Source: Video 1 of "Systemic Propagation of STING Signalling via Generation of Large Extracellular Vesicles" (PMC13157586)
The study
The authors use a Drosophila larval tumour model, in which clones of cells in the eye-antennal discs express oncogenic RasV12 and lack the polarity gene scribble (RasV12, scrib-/-). They ask whether and how such malignant cells release extracellular vesicles and what part these might play in communication with the host immune system.

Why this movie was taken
It is part of the basic description of the model in the living animal; a companion movie shows a larva with clones expressing RasV12 alone. Filmed here is the anterior region of a live, whole-mounted larva carrying RasV12, scrib-/- clones, 10 days after egg laying, with anterior to the upper right. GFP (green) is expressed in the clonal cells; no other marker is shown. Single panel, confocal z-projection of a 33.3 µm stack. The printed clock runs from 0 to about 30 min over 31 frames, so about 1 min apart. Scale bar 250 µm. Individual structures are not labelled in the frames.

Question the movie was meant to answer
Where in the living larva is GFP signal from the clones found, and does its distribution change over half an hour?

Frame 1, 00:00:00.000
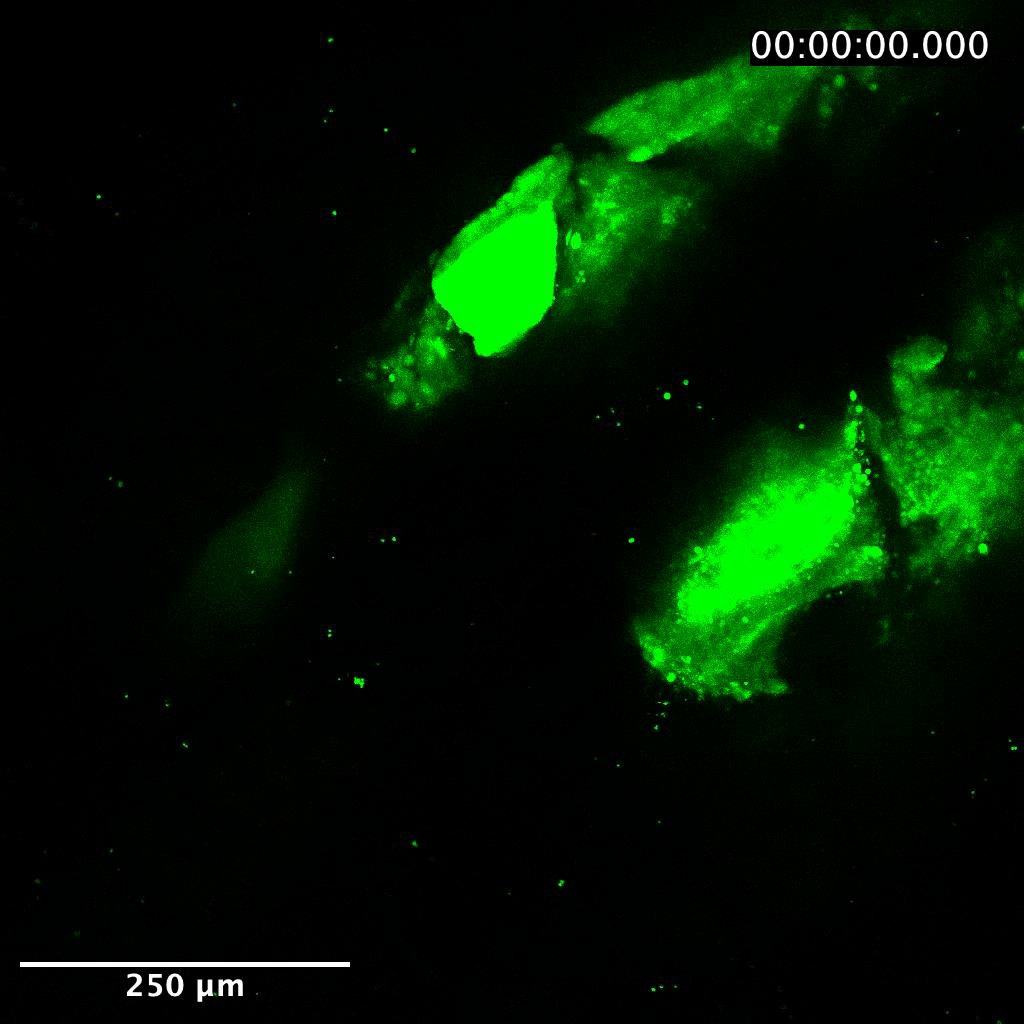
The paired eye-antennal discs are epithelial sacs that lie in front of the brain and normally grow as a single polarised layer, which becomes the adult eye, antenna and head cuticle at metamorphosis. In the clones, RasV12 drives growth and survival, while loss of Scribble removes a basolateral polarity determinant. From other work, this combination gives invasive overgrowth with JNK activation and delayed pupariation, which fits an animal still larval at day 10, when wild-type larvae would have pupariated around day 5. Open circulation bathes the discs in haemolymph, so material shed by the tumour could reach haemocytes and distant organs.

Clonal cells already form two large, irregular masses in the anterior body, probably the left and right overgrown discs. Each has a saturated core, where GFP-expressing tissue is probably thickest or expression highest, and dimmer, granular lobes with rounded bodies along the edges and clefts. A faint patch lies posterior to one mass, perhaps deeper tissue.

Small GFP-positive puncta also lie well away from both masses. Most are a few micrometres across, too large for single exosomes to be assumed; they could be large vesicles, cell fragments, haemocytes carrying GFP, or autofluorescent particles. Whether they move over the half hour will help separate these.

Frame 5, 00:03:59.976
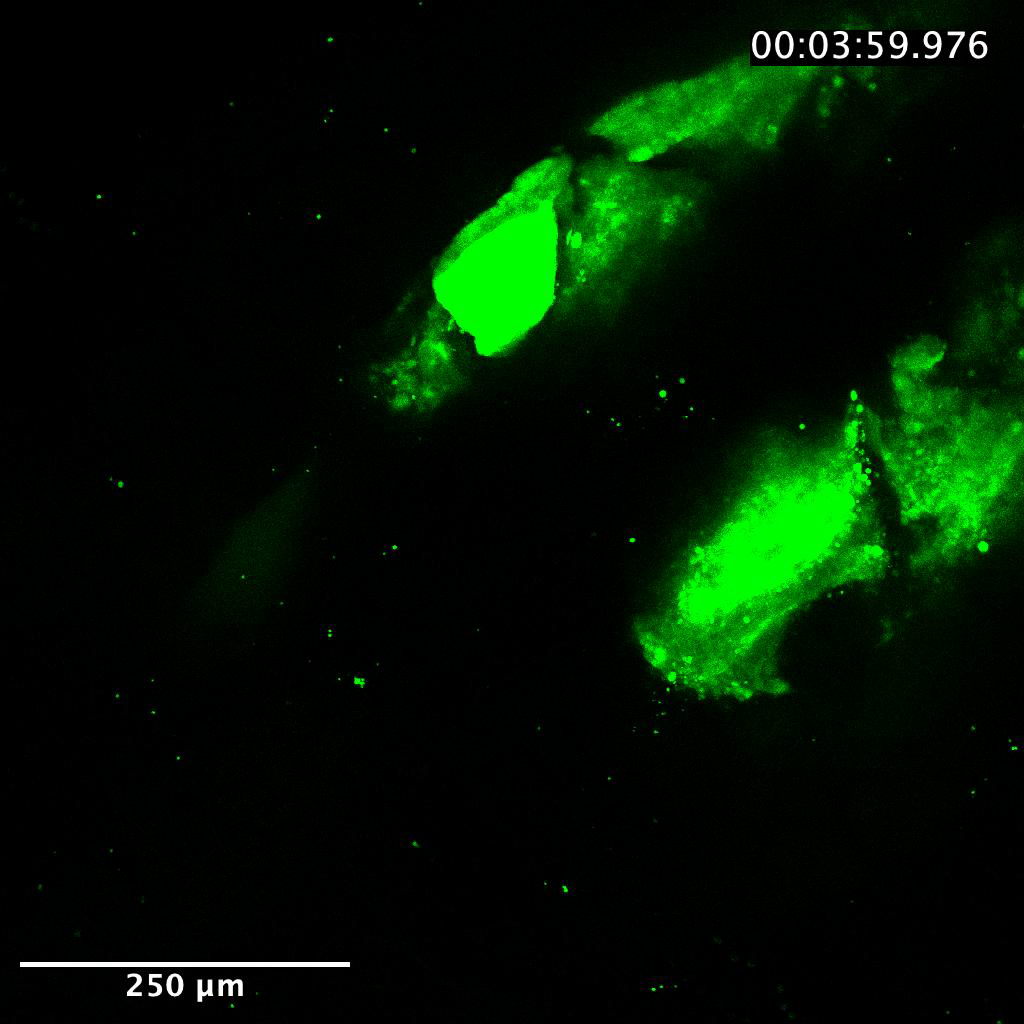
The tumour masses hold their shape over these four minutes: the bright cores, the clefts and the rounded bodies lining them stay in place. Growth and invasion by RasV12, scrib-/- cells take hours to days, so this is expected, and no cell or fragment visibly detaches.

The puncta away from the clones behave in different ways. Several stay fixed, which suggests they are stuck to tissue or cuticle. In the small group between the two masses the brightest punctum shifts about 4 µm and a neighbour about 9 µm. One punctum beside the first mass creeps roughly 12 µm posteriorly, and a faint one farther lateral covers about 20 µm. Others appear or vanish, perhaps by leaving the imaged depth. The movers are probably loose in nearly still fluid or loosely attached; freely circulating haemolymph would carry particles much farther. Crawling haemocytes remain possible, and GFP alone does not show that the clones shed these particles.

The faint posterior patch fades within two minutes while the second mass's anterior lobe brightens slightly, so the tissue more likely shifted in depth than bleached or lost GFP.

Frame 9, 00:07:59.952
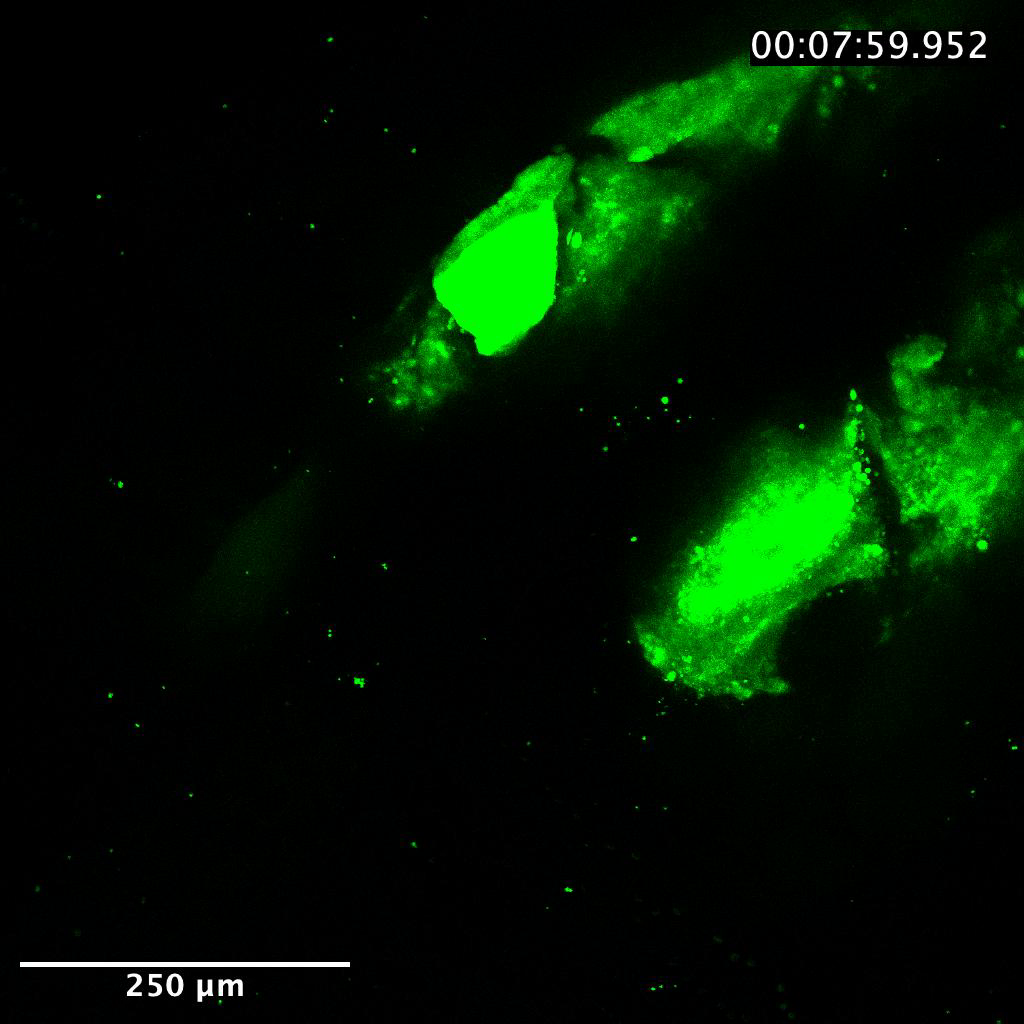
Some of the GFP-positive particles outside the clones are loose and drift independently, while the tumour masses and the rounded bodies along their clefts stay in place. Followed minute by minute, one punctum posterior to the clones appears to travel about 30 µm, keeping roughly the same heading, whereas another nearby seems to cover about 15 µm on a different course. In the group between the masses, the brightest particle shifts about 5 µm while its close neighbour barely moves, and another brightens into view. Whole-animal motion would carry them all together, so these are probably particles in slow, uneven haemolymph currents, jostled by diffusion, or crawling haemocytes. Several other puncta remain fixed, and none is seen leaving a clone.

The faint posterior patch is still detectable and little changed, so it had only dimmed earlier and not disappeared; this argues against steady bleaching.

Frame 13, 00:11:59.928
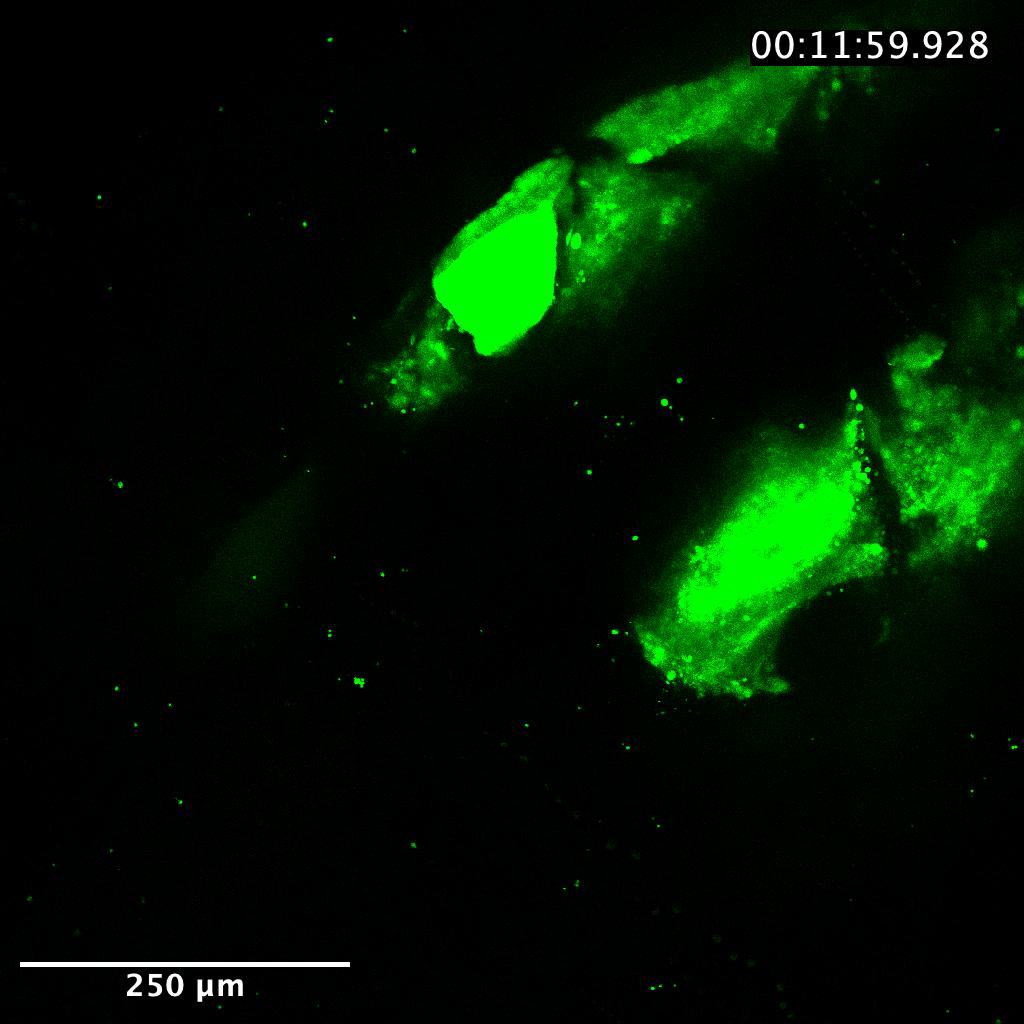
Two GFP-positive particles come to lie at the posterior tip of the first mass. The larger, about 4 µm across, becomes distinct on the rim of a terminal rounded body at about 9 min and works its way to the edge by 12 min; it could be a fragment starting to leave the clone or a particle crossing over it. A fainter one approaches the same tip from behind, so particles move both ways there.

Elsewhere loose particles still move independently. One between the masses drifts posteriorly by about 20 µm over the four minutes, keeping nearly the same heading. The brightest particle nearby wobbles a few micrometres, and its neighbour stays put. Steady drift beside jitter and attachment suggests uneven local flow or crawling haemocytes.

The tumour masses keep their overall form. Faint rows of evenly spaced dots become clearer posterior to the masses and start to show between them, running across the body axis. Such order suits cuticular denticles, weakly autofluorescent, far better than tumour material, so the imaged depth has probably shifted toward the cuticle. The same shift could sharpen the rounded bodies and dark gap in the second mass's anterior lobe.

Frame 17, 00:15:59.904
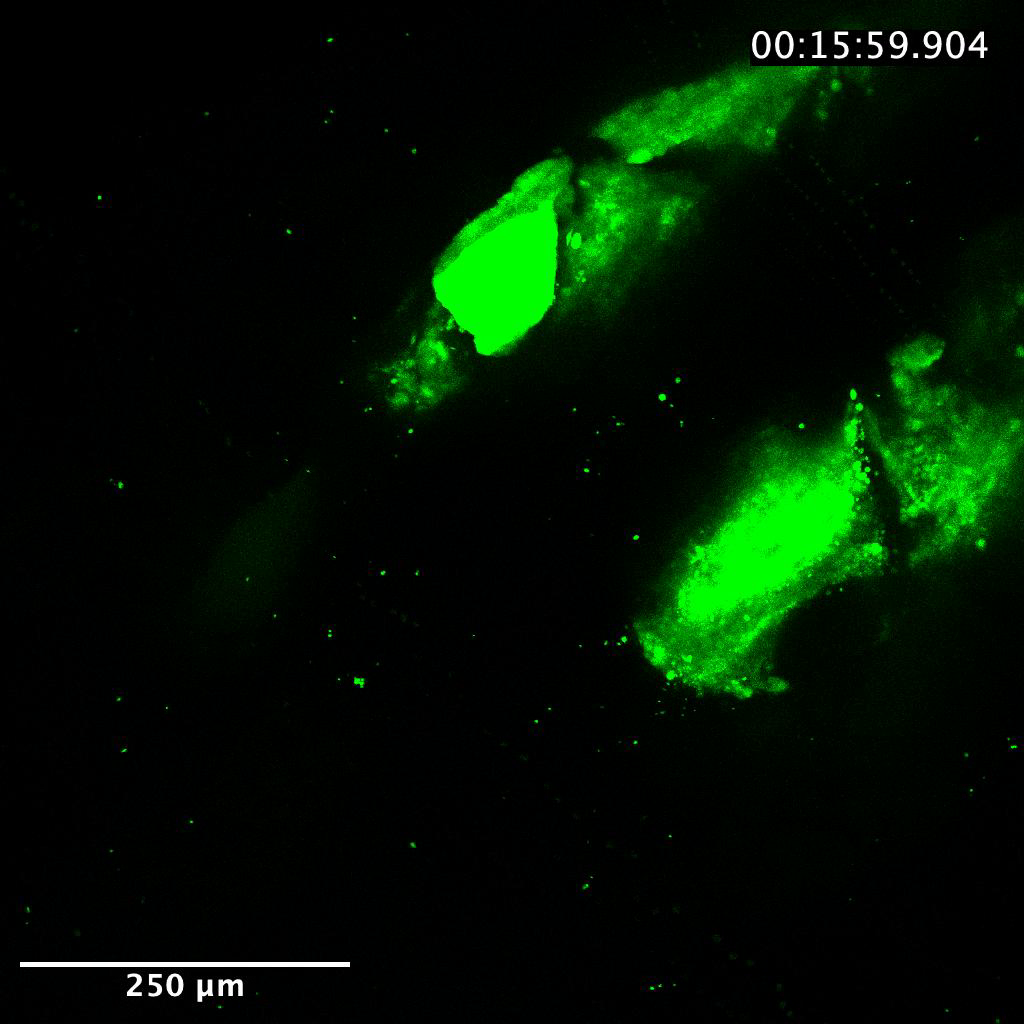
Two GFP-positive particles now separate from clone outlines, the first clear cases in this movie. The particle at the posterior tip of the first mass moves about 16 µm posteriorly and by 16 min lies in the dark space behind it. The other starts as a bright speck on the edge of the lobe anterior to the second mass's cleft and moves about 25 µm posteriorly, minute by minute, toward the tip of the cleft. Both fit fragments or large vesicles released by the tumour, but the projection hides depth, so particles or haemocytes passing above or below the tissue would look the same. Traffic also runs the other way: a larger punctum near the posterior end of the second mass moves roughly 9 µm toward its margin. Proximity to a clone therefore does not by itself show origin.

The masses otherwise keep their form. In the anterior lobe the dark gaps widen and some rounded bodies lose definition, while the presumed denticle rows nearby become clearer; continued slight movement in depth explains both better than tissue remodelling. Other distant puncta drift 10–25 µm, mostly posteriorly, while some stay fixed, consistent with uneven local flow.

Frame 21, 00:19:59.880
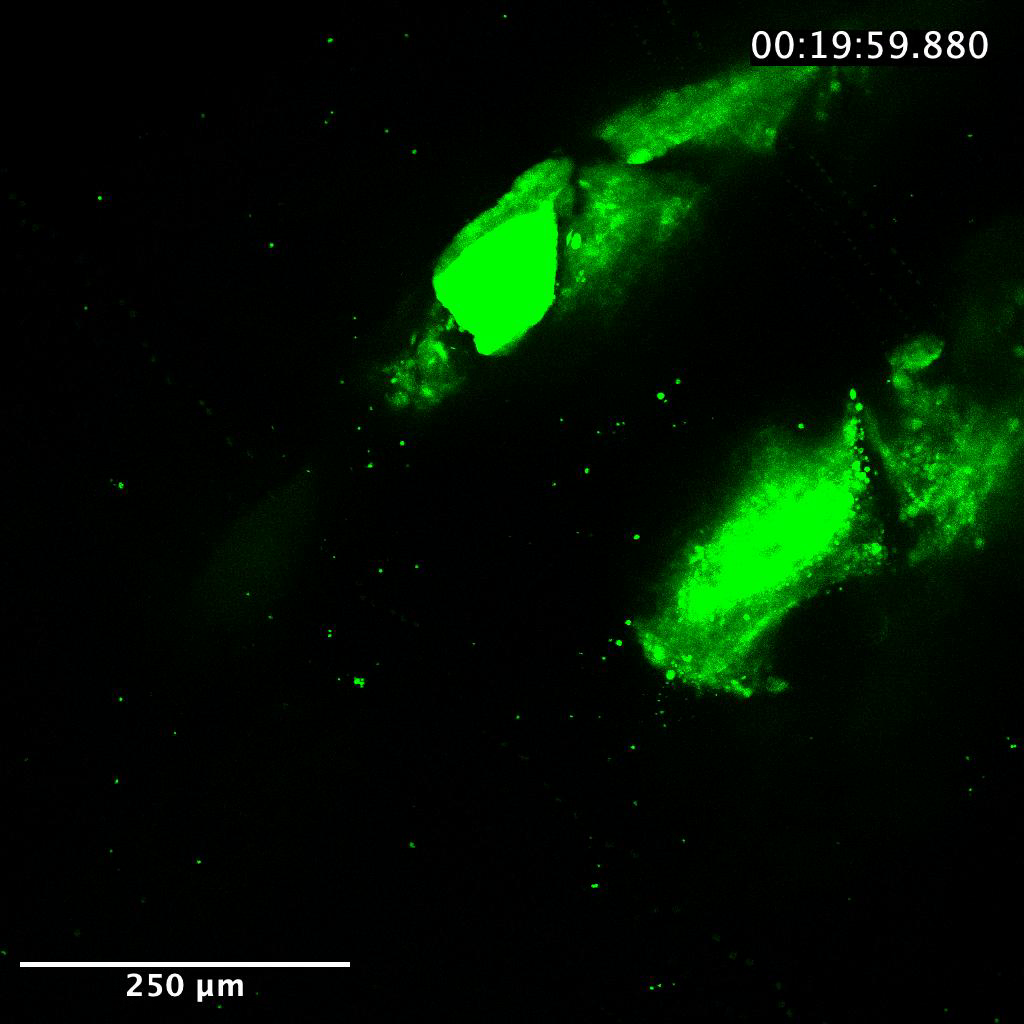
The two particles that came away from clones now part ways. The one behind the first mass goes about 11 µm farther posteriorly, so release there stays possible. The speck off the second mass's anterior lobe edges out a little more, then moves about 15 µm anteriorly and ends beside the lobe's margin. A particle or haemocyte already moving through the surrounding fluid could do this, which weakens the case for shedding there. The larger punctum at the second mass's posterior end also backs off about 5 µm, while another brightens beside it.

A new bright particle becomes distinct behind the first mass at 18 min and travels about 15 µm posteriorly in two minutes; it probably rose into the imaged depth, since no exit from the clone is seen. Farther posteriorly, two puncta travel about 25 and 30 µm on similar headings while close neighbours stay fixed. Shared slow haemolymph flow past attached particles explains this best.

The cores stay in place, but the second mass's anterior lobe dims by about a sixth as its rounded bodies sharpen and more presumed denticle rows emerge, consistent with continued body-wall movement in depth.

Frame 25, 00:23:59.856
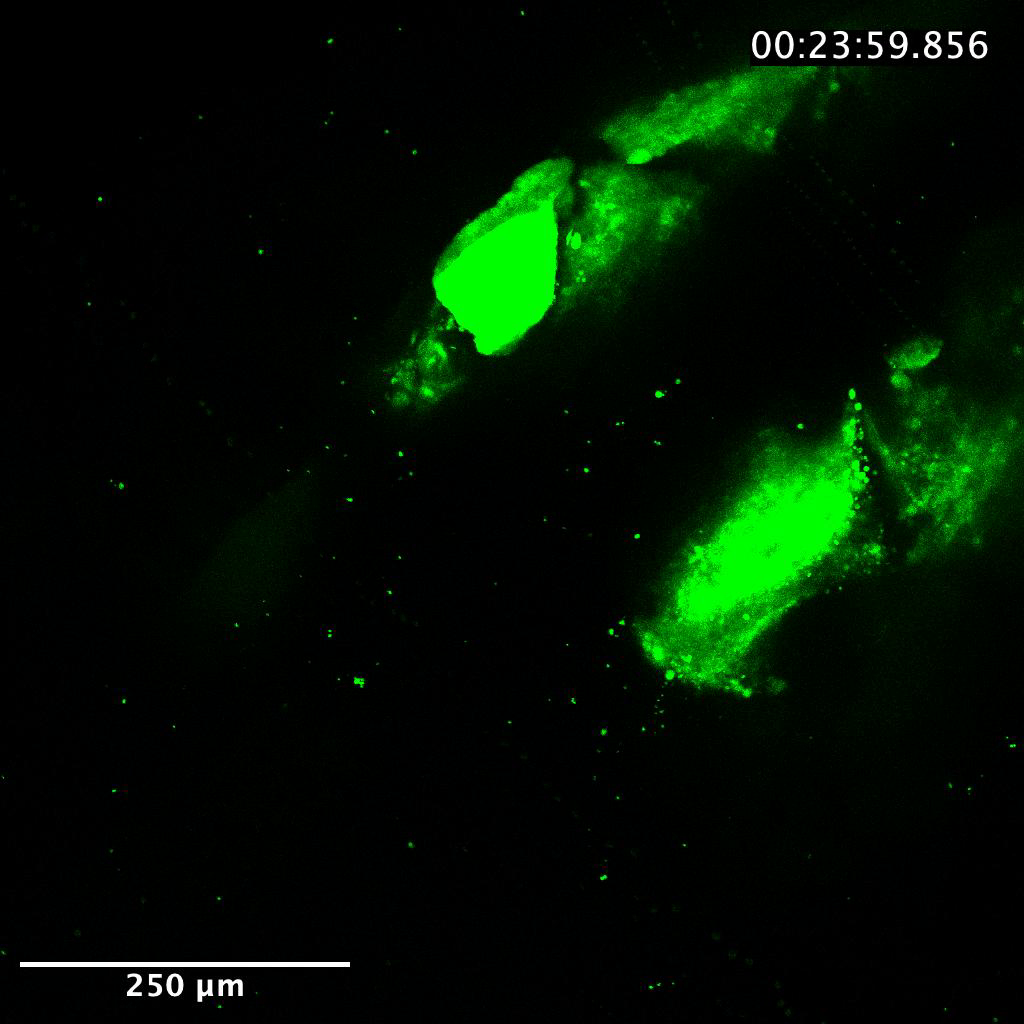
A large GFP-positive body appears behind the second mass. It rises out of the dark as a faint, irregular object at 22 min, brightens, and moves about 18 µm posteriorly by 24 min. At roughly 5 by 7 µm it is bigger than most puncta, so it could be a detached tumour cell, a large fragment or a haemocyte carrying GFP; it comes up from another depth and is not seen leaving the clone. The bright particle behind the first mass travels another 30 µm posteriorly, and a punctum beside that mass drifts about 9 µm the same way. Far behind the second mass, one punctum creeps forward by about 8 µm, and neighbours of several movers stay fixed, so any current must be uneven. Crawling haemocytes remain possible: larval haemocytes ex vivo averaged about 13 µm per minute [PMC3863427].

Puncta become more numerous 50–120 µm from the clones, mainly behind them, but hardly at all farther away. The larger punctum at the second mass's posterior end slides 10 µm along its margin. The anterior lobe loses a fifth of its signal as the presumed denticle rows lengthen, consistent with movement in depth rather than loss of clonal cells.

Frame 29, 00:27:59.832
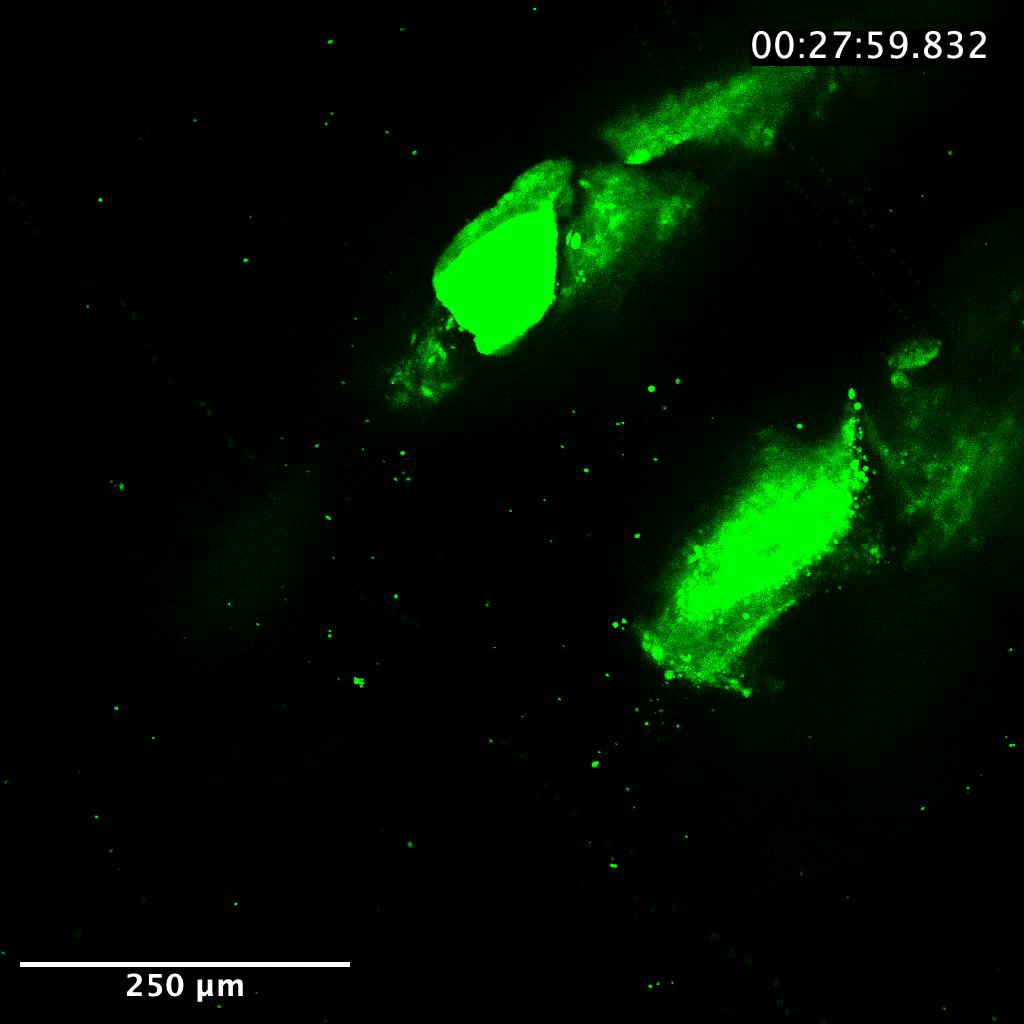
Several loose GFP-positive particles keep the headings they had earlier, which points to transport beyond random jostling. The large body behind the second mass moves about 25 µm farther posteriorly, and the bright particle behind the first mass goes another 20 µm or so the same way. The punctum beside the first mass continues posteriorly by about 13 µm, and one much farther back covers about 24 µm. Far behind the second mass, the exception creeps forward again, by about 16 µm. Diffusion of micrometre-sized particles could account for the smaller steps, but the persistent courses, mostly posterior, fit uneven haemolymph currents or crawling haemocytes better.

The larger punctum at the second mass's posterior end reverses, returning about 6 µm toward its neighbour. Fine specks just behind that mass rearrange and spread more loosely. They could be tumour-derived debris or vesicles, but none is seen leaving the tissue.

The bright cores stay in place, whereas the anterior lobe loses about a quarter of its signal and its visible outline shrinks. Fixed puncta have kept their brightness, so bleaching is unlikely and a continuing shift in depth is the better explanation.

